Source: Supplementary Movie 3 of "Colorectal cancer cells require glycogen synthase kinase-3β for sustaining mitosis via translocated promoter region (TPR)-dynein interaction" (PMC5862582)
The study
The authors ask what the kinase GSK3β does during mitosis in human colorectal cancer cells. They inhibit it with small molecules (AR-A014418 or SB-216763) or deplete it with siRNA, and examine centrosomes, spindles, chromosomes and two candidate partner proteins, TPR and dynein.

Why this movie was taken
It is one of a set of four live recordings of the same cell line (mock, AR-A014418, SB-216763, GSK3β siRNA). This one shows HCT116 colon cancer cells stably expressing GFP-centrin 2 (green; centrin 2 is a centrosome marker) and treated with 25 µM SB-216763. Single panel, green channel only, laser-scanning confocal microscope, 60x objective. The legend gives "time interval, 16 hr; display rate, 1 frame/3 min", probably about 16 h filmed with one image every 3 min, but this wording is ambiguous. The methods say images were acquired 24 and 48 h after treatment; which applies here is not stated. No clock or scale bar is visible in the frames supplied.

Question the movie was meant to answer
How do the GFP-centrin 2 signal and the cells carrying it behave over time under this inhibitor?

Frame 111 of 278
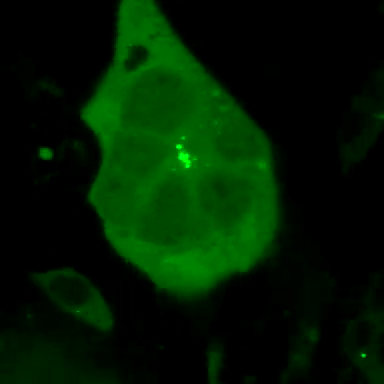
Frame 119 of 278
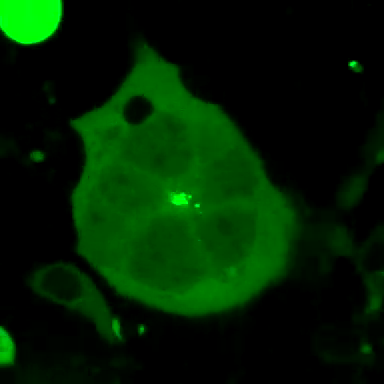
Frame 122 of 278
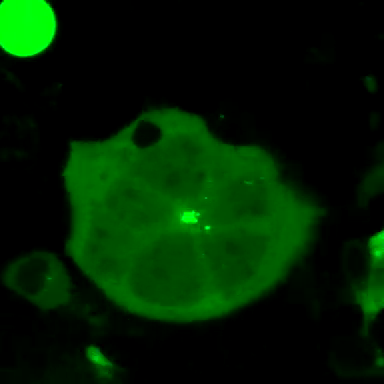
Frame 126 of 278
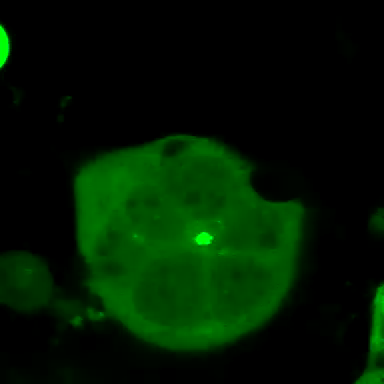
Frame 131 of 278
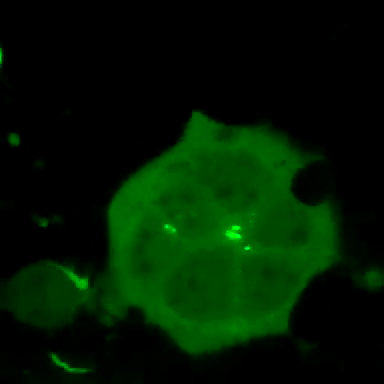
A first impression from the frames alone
A single interphase centrin cluster comes apart into several separated sites. Seen: a multi-point cluster lies among the nuclei at frames 111-131. At frame 137 a site among the left-hand nuclei is the brighter one and the centre is a short string. At frame 144 points lie in a line toward the right-hand nuclei. At frame 165 at least five sites lie near different nuclei. The nuclei stay intact, so these are not spindle poles. Known: extra centrosomes are usually held together in interphase by linker proteins, dynein and microtubules, and GSK3β has reported links to dynein transport. Inference: loss of cohesion, or each nucleus capturing its own centrioles, could scatter them and predispose the cell to multipolar spindles before mitosis starts.

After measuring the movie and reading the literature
Centrosome dots spread apart in one giant cell
In one giant cancer cell given a GSK3β inhibitor, a central group of centrosome-marker dots disappeared and dots were then seen at several places around the nuclei, but only one of five later sites could be followed out from the centre and a change of focus explains some of the rest.

The claim needs the height of each focus and a second centriole marker. Neither can be had: the movie is one optical plane, one colour, with clipped pixels. It also needs untreated multinucleate cells, and none appears in the other movies viewed. What follows concerns one cell.

Cancer cells with extra centrosomes usually keep them bundled between divisions. In this giant cell, nuclei ring a bright group of GFP-centrin 2 foci. I aligned frames to the nuclei, suppressing the foci, so drift and rotation could not mimic movement. At 116-129 the foci have a median spread of 11 px; at 150-163, 65 px. Central signal falls from mostly 6,000-9,600 units to near zero by frame 156 and stays there to 170. Over 130-170 the nuclear array changes size by no more than 4%. So the central group really leaves this plane of the nuclear ring.

Where it goes is less certain. Of five sites at frame 165, one was followed outward between two nuclei, from 5 to 27 px over 140-157, with a gap before its final place; one has a partial path; three have none. The largest, on the left, fades in about 70 px away at 125-132, and total in-plane signal rises from about 8,000 to as much as 17,000. Pools also flicker: the centre reads 901 at frame 138 and 5,944 at 139, and the left drops to a third and recovers over 155-164. Spread falls again at 171-182, and a bright focus is near the middle at 207-211. Focus therefore contributes, and 'a single cluster comes apart' is too strong. True outward movement of some foci plus focal entry of others is the best reading, at about 55%.

Nuclear outlines remain until shortly before blebbing at 213, so the sites are not spindle poles; prophase cannot be excluded without DNA or cell-cycle markers. Nuclear contrast declines throughout.

The transition appears in 0 of 3 other movies; their cells are not comparable. No drug effect can be claimed, and dynein, linker loss or nuclear capture are untested.

The source text says only that foci moved back and forth until mitotic death; its Fig 2A shows separated interphase γ-tubulin spots in fixed cells. Scattering of interphase clusters, with intact lamina and on dynein inhibition, is published (PMC4260758), as are cycles of clustering and declustering (PMC13159102). What remains is a live example in a many-nucleus cell. Z-stacks and linker stains in treated and untreated multinucleate cells would decide it.

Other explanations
1. Mainly a focal-plane or height change, with sites already separate (about 30%). For: left site fades in; total signal rises; focus flicker at 137-139 and 155-164; cell shape changes; a central focus reappears late. Against: one in-plane outward path; central signal near zero for frames 156-170 with the same nuclei visible.

2. Some foci are centrin aggregates rather than centrioles (about 10%). For: GFP-centrin 2 expression, saturated blobs, an early edge blob that vanishes. Against: close doublets at 162-163 and 165-174 look like centriole pairs. Not tested with a second marker.

3. Rotation, shear or swelling of the cell (about 5%). Against: registration, and scale 1.00-1.04 over 130-170.

4. Among causes of true dispersal, not ranked: prophase separation (scattering with intact lamina in about 10% of N1E-115 cells), drug effect, pre-death decline. A simple prophase is less easy to fit, because separated sites are seen from frame 130 to about 197 without visible envelope breakdown, about 3 h if 3 min per frame; but nuclear contrast does fall steadily.

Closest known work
Nearest opened: PMC4260758 (passages). Amplified centrosomes form a tight interphase cluster; about 10% of cells, called prophase with intact lamina, show scattering; declustering drugs or dynein inhibition scatter interphase clusters. Same kind of event. Left as new here: only a live example in one many-nucleus colon cancer cell under a GSK3β inhibitor, without a matched control.

PMC13159102 (passages): clustering and declustering through the cancer cell cycle, live CDK5RAP2; differs in HSET focus and mitotic window.
PMC5918241 (passages): transient interphase splitting and regrouping, including four-centriole and fused cells; differs in few centrioles.
PMC11186502 (passages): centrosome clusters in polyploid megakaryocytes, declustering in mitosis or with griseofulvin.
Not opened, abstract openings only: PMC4441491, PMC9597181, PMC4038944 (linker and Nek2); PMC2850381 (BICD2-dynein tethering in G2).

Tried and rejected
First registration script gave no output; replaced by a grid search. Nearest-neighbour track A swapped identity, so only raw positions at 139-146 are used. Track B is used to 157; its link to the focus at 164 is inferred. Signal conservation between pools cannot be tested: clipping and changing total. Centre fraction was dropped as main evidence because entry of the left pool lowers it by itself. Automatic counts in the other movies picked up edges and texture. Nuclear contrast falls steadily (p5/p90 0.47 at frame 67, 0.64 at 127, 0.78 at 187): thickening or envelope leakage, not resolved. The edge-sharpness measure (2.1-2.6 from 114 to 150, falling to about 1.9-2.2 after 162) shows focus or shape did change. Searches for axin2/β-catenin cohesion and GSK3-BICD gave no direct hit.

